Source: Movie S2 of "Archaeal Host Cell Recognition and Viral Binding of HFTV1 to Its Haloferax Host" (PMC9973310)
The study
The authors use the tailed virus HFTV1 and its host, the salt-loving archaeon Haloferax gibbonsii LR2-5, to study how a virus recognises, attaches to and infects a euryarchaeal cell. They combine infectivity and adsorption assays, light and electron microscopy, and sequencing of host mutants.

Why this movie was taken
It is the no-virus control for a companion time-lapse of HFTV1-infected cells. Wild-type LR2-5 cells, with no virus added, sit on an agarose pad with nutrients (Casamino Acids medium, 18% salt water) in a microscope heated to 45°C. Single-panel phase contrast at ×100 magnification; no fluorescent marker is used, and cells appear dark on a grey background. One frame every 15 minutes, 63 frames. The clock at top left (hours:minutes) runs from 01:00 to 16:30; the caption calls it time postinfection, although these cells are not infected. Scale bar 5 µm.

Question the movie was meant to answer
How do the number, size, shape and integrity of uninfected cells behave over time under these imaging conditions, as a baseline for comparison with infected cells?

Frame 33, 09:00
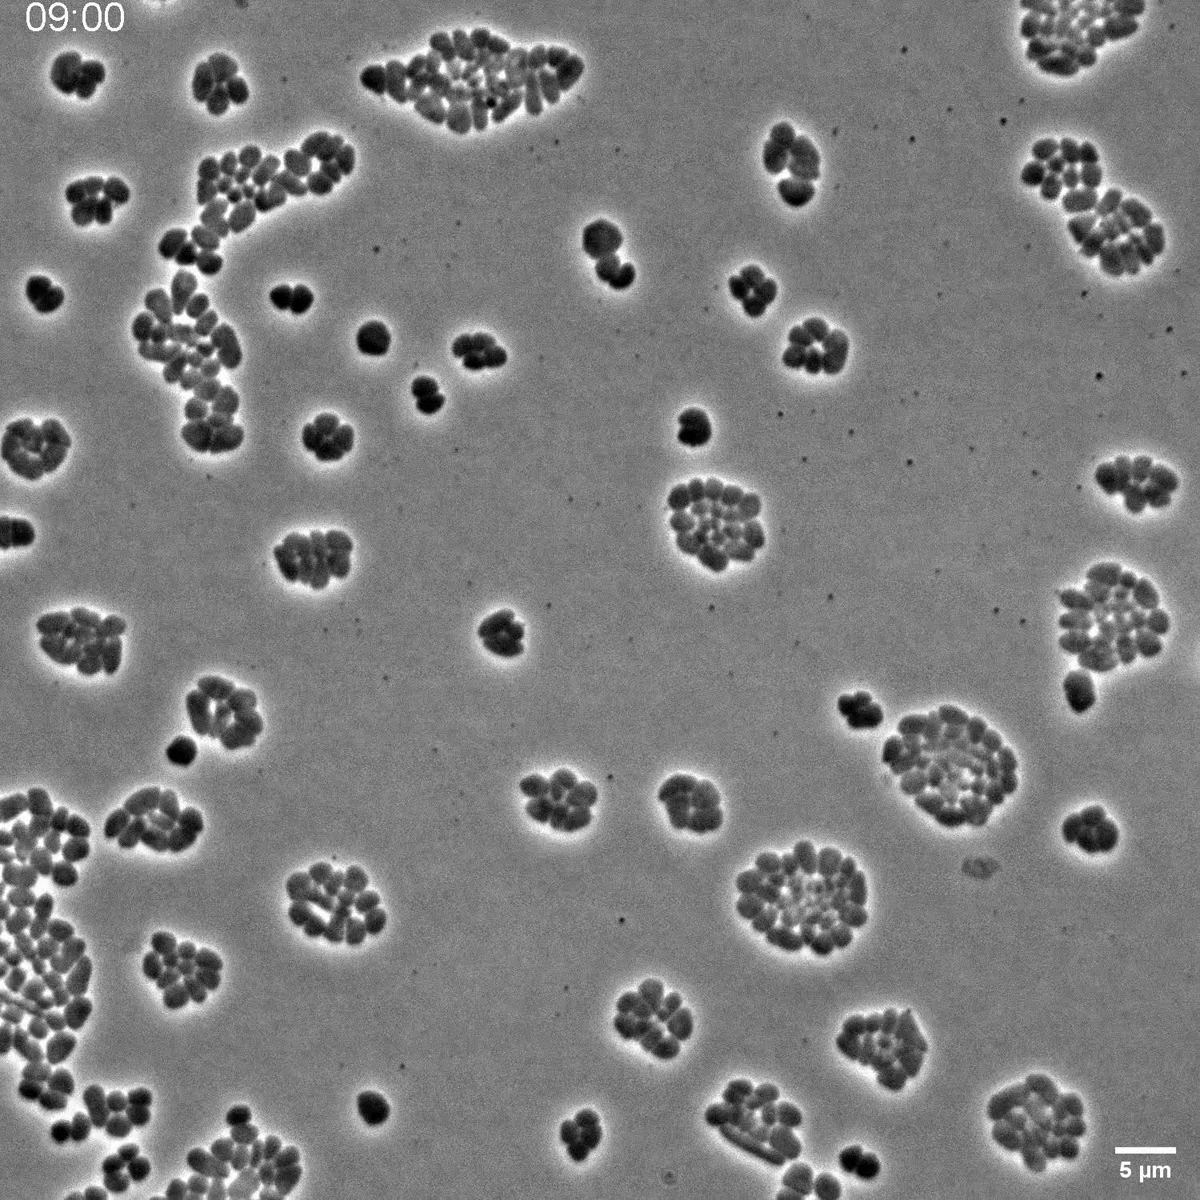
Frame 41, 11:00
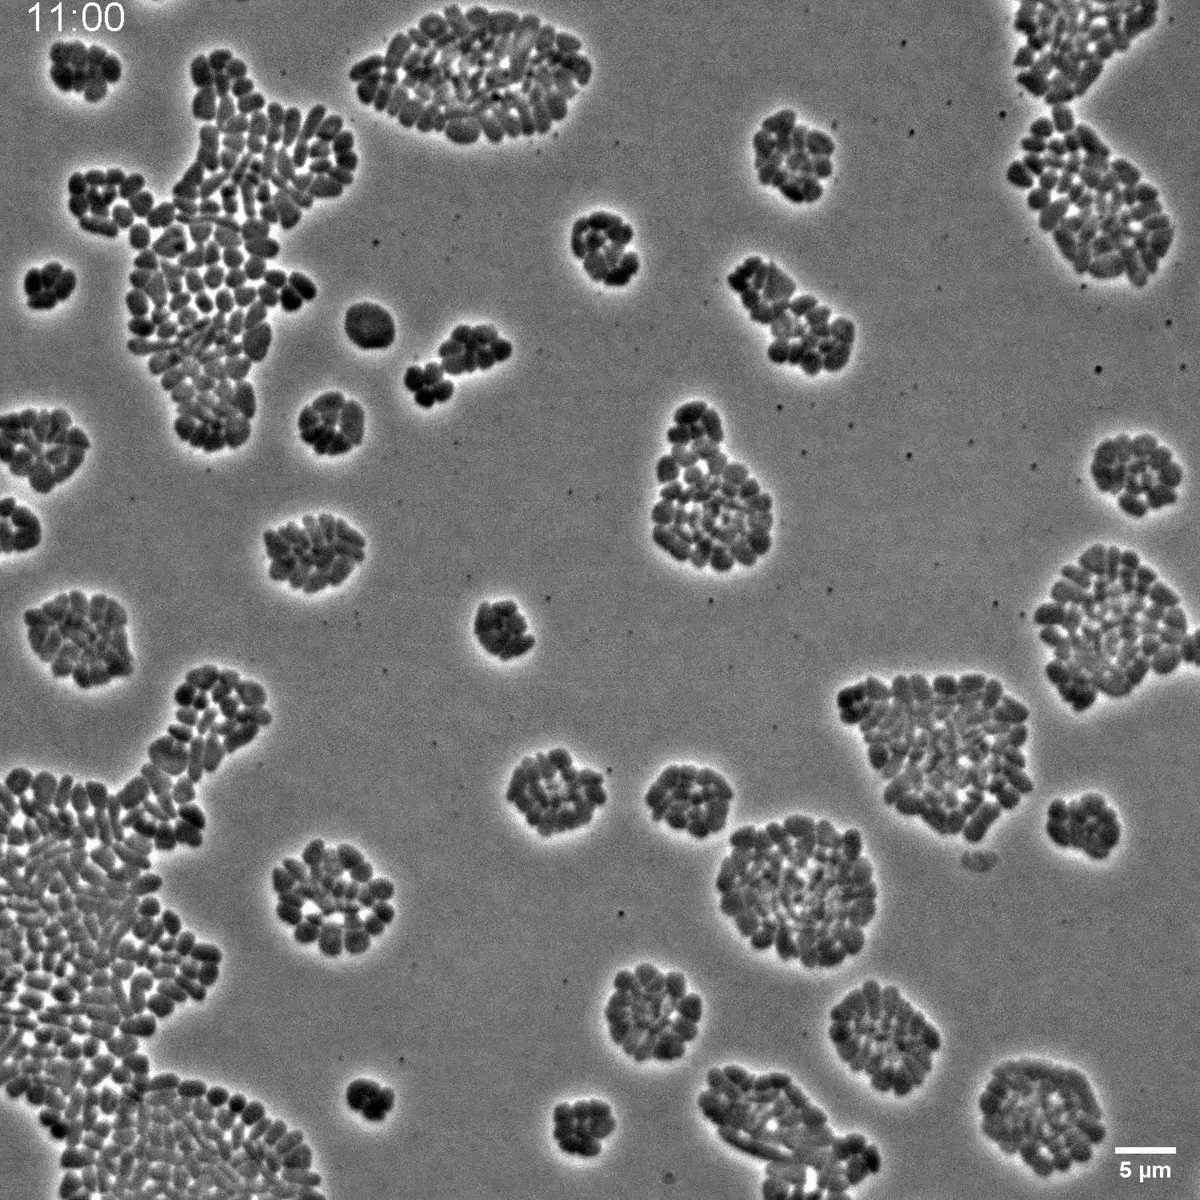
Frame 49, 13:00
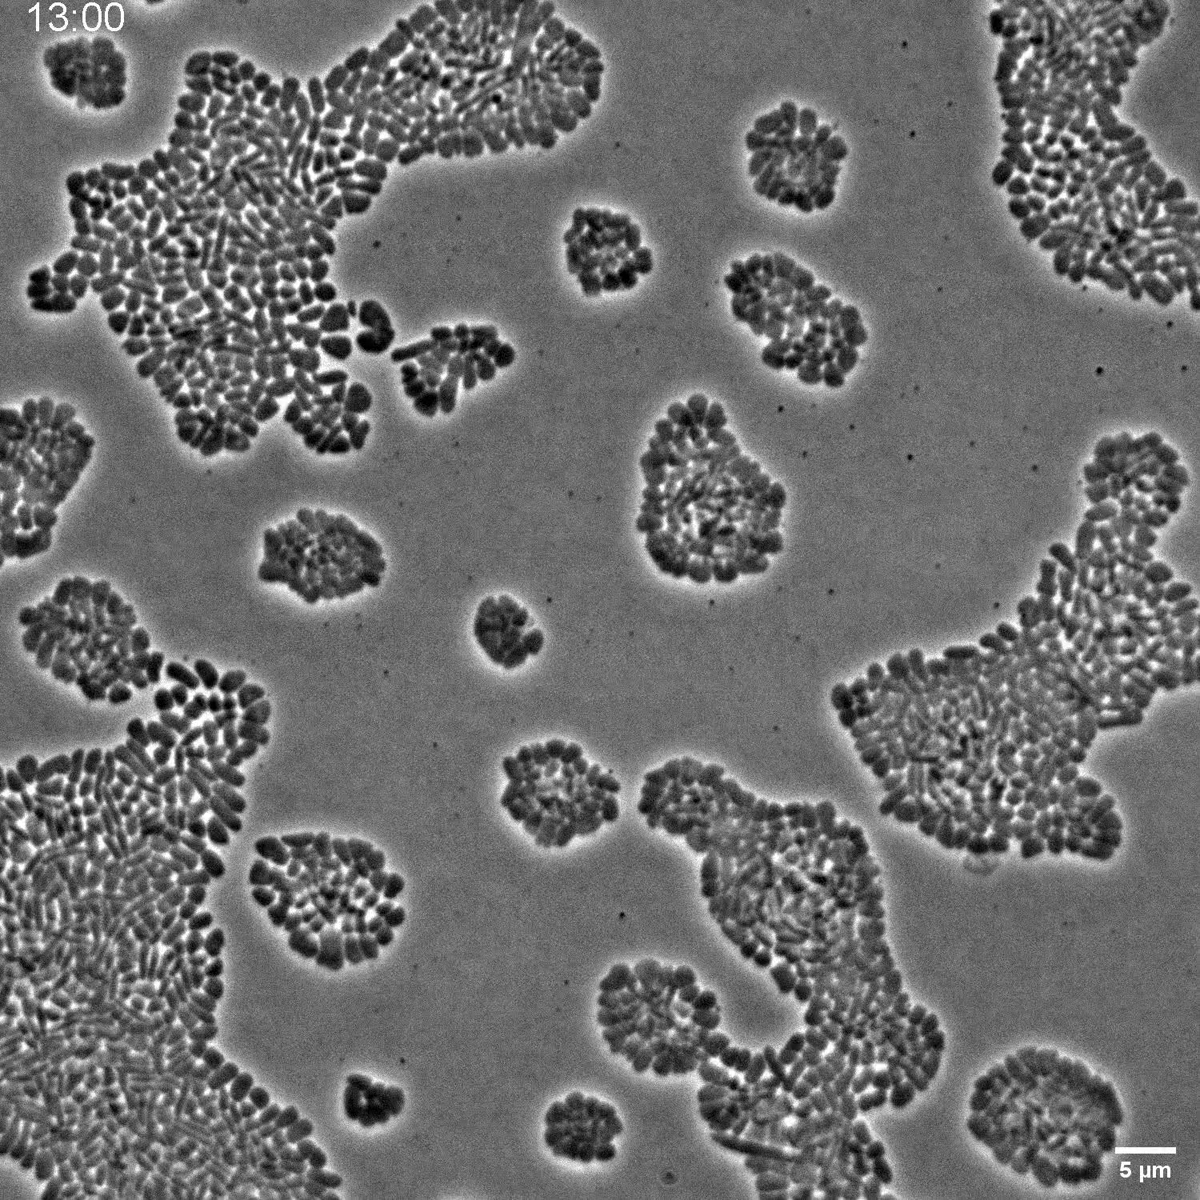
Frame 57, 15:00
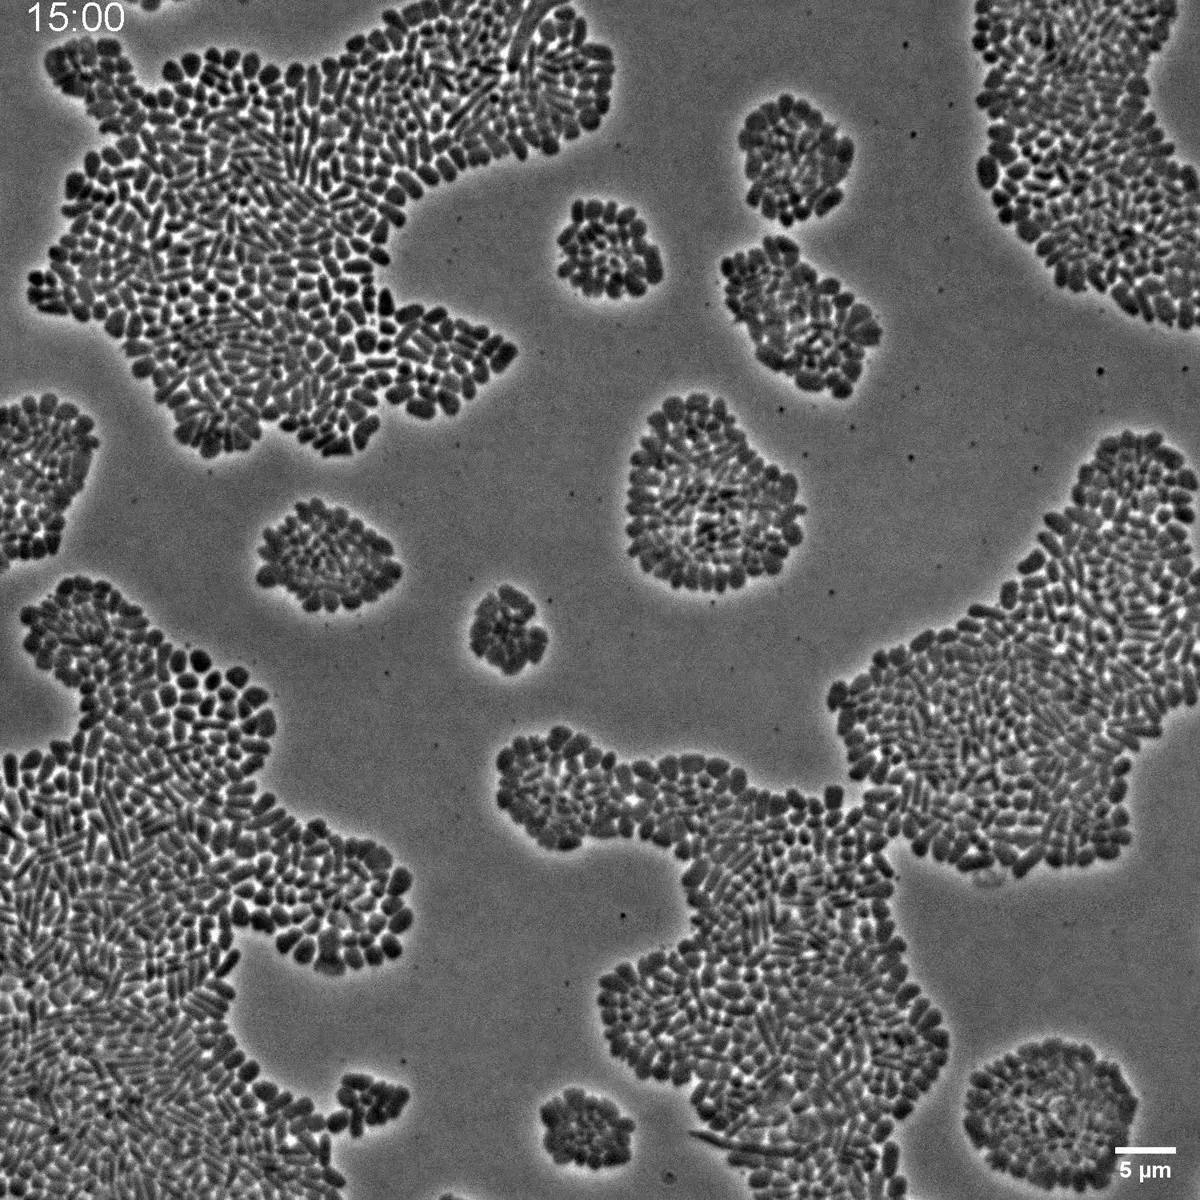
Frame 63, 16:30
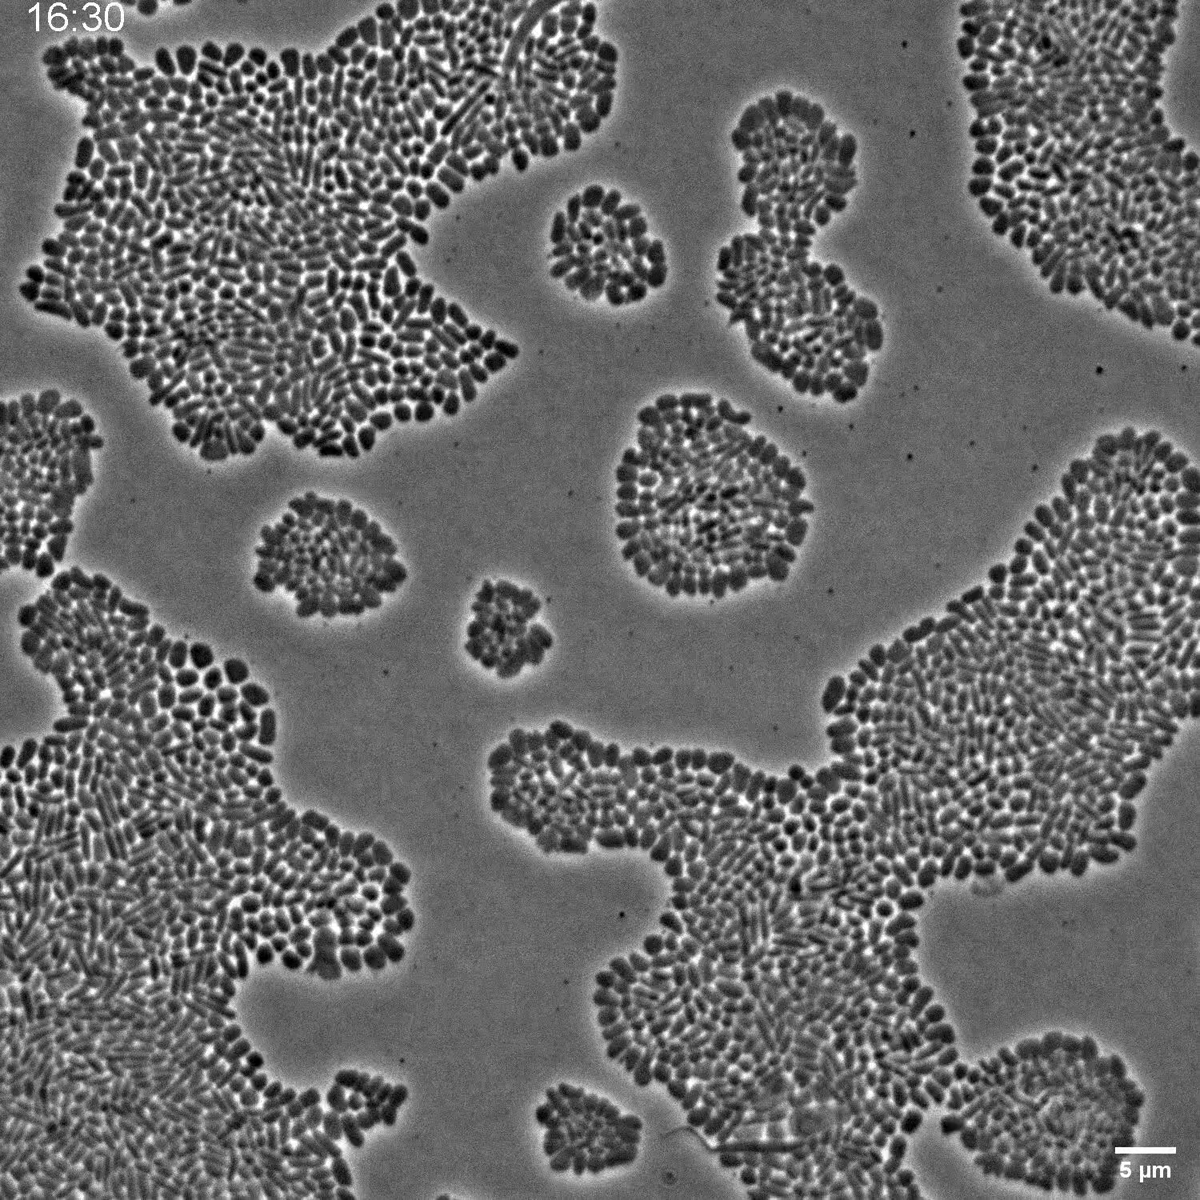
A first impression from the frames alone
Cells loosen and become plump again where two sheets join. Frames: after contact, cells at several junctions look darker and rounder, with wide bright gaps, although they now lie inside a sheet where cells are otherwise narrow and tightly packed. It is clearest at 13:45 in the lower-central sheet and recurs at the bridge by 15:30-16:30. Some jumbled patches of the lower-central sheet flatten after the merge. Inference: joining releases lateral or pad pressure and the envelopes recover their shape, so the narrow inner form would be a reversible response to confinement rather than a fixed developmental state. Former rim cells simply being enclosed is the main alternative.

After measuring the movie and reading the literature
Inner cells widen at one of three seams
Where sheets of a salt-loving archaeon grow together, the traceable plump cells at two seams had been edge cells or were already wide, but at a third seam narrow inner cells really did become about 13-20% wider around the time of contact, in one movie and with an unknown cause.

What could not be tested comes first: cell height, pad force and a second field of view. The infected-cell movie forms no sheets. Any account in terms of pressure is therefore inference.

The first reader saw plump, loosely spaced Haloferax gibbonsii cells where sheets join, and suggested that narrow inner cells recover their shape. The plump cells are there, but they have different histories at different seams.

At the closing bay, 7 of 11 plump enclosed cells had been rim cells while the bay was open; 4 of 11 could not be traced that far and none was shown to start as a narrow inner cell. At the upper-left seam 3 of 5 were former rim cells, one was already wide and one untraced. Inner cells around these seams did not widen: 8 of 62 by more than 15% at the bay and 2 of 22 at the upper left, where the median fell. So the alternative the reader named, enclosure, fits two of three seams. I first thought that enclosed rim cells also narrow. Segmentation says 17 of 22 unique bay cells did; a contrast-normalised width says 9 of 21, so that claim is not secure.

At the bridge the reader is partly right. Of 9 plump enclosed cells, 4 began as narrower inner cells. Among 26 inner cells followed from frame 54 to 60, 11 widened by more than 15%, against 45 of 382 controls; the contrast-normalised measure gave 14 of 26 against 51 of 377, and before contact the change was absent, 1 of 16. Random control patches rarely match it. Yet full conversion is rare: 2 of 21 narrow cells reached 12.5 pixels by frame 62, against 8 of 276 controls.

The bridge region came out of a jumbled patch that had begun settling before contact, so I tested whether tilted cells were simply lying down. Round-looking cells lengthened without much widening (0 of 9), as expected of settling; but 11 of 17 already elongated cells widened, which settling alone does not predict. Area rose 1.29-fold, so local growth or flattening remains possible. Brightening gaps elsewhere produced no apparent widening.

The paper uses the movie only to show that uninfected cells divide; Figure 2C shows touching groups without comment. The nearest result is a compressed Haloferax volcanii tissue with wide peripheral and taller central cells, in which H. gibbonsii grew as stacked colonies instead. What remains new is small: the origin of seam cells in one movie, and a moderate widening of inner cells at one of three seams. More seams, a membrane dye and height measurement are needed to establish cause.

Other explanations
1. Enclosed rim cells explain everything. For: bay and UL. Against: 4 of 9 plump bridge cells were inner cells that started narrower. About 0.1 at the bridge, 0.8 at the other two seams.

2. Tilted cells settling flat. For: a jumbled patch at frames 45-50 becomes the bridge region, and dark round spots were there by frame 52, before contact; an isolated colony shows a jumble too, and a brief widening at frames 50-52 (1.06). Test: settling should lengthen round-looking cells, and it does (9 cells: length 1.20, 0 of 9 widened by more than 15%). But 11 of 17 cells already elongated widened by more than 15%, median 1.18, with length 1.09, which simple settling does not predict. About 0.25 as main cause, likely a contributor.

3. Halo or threshold. For: bridge gaps brightened as widths rose. Against: the contrast-normalised width gives a larger effect (1.18), and the left-sheet interior brightened from 0.21 to 0.30 at frames 56-57 while its widths stayed at 0.99. About 0.1 as sole cause.

4. Faster growth near the seam. Area rose 1.29 in the bridge cells against 1.04 in controls, and length 1.14 against 1.05. So cells grew or flattened in both directions; projected area cannot separate these. The right-hand sheet also widened slightly (1.07, frames 54-57). About 0.3.

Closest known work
Nearest: PMC7617734 (opened), Rados et al., Science 2025. Compressed Haloferax volcanii forms wider, shorter peripheral and taller central cells, in a programme called reversible; H. gibbonsii instead grew as stacked colonies. Same: wide edge and narrow centre under a pad. Differs: compressed tissue against separate dividing cells on soft 0.3% agar; no merging in the passages read. It argues that the low height of peripheral cells is not direct pad compression, which goes against a simple pressure account. Left as new: origin of plump cells at seams, and inner-cell widening at one seam.
PMC4208374 (opened): E. coli under agarose; vertical pad force predicted highest in a narrow ring at the colony edge, centre invades the pad. Differs: walled rods, isolated colonies.
PMC7921747 (opened): same strain, rods early and plates late in liquid; no sheets.
PMC3498271 and PMC12106844 (abstracts only): bacterial colonies with monolayer edge and multilayer or upright centre; no merging mentioned.

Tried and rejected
My earlier claim that enclosed rim cells narrow at all three seams was cut back: it used overlapping tracks, and at the bay the half-depth width shows no net narrowing (9 of 21). My earlier '0 of 22 reached rim width' depended on averaging; single frames give 1 of 22 and 2 of 21. The first rim mask was offset and was replaced. A check returned no output. Local width map shows no lasting wide band at old seams. The earlier right-sheet merge (frames 42-46) was inspected only by eye and showed no striking plump seam. Radii and frame windows were chosen after looking; the bridge result held for 60, 90 and 120 px and ends at frames 60, 62 and 63.

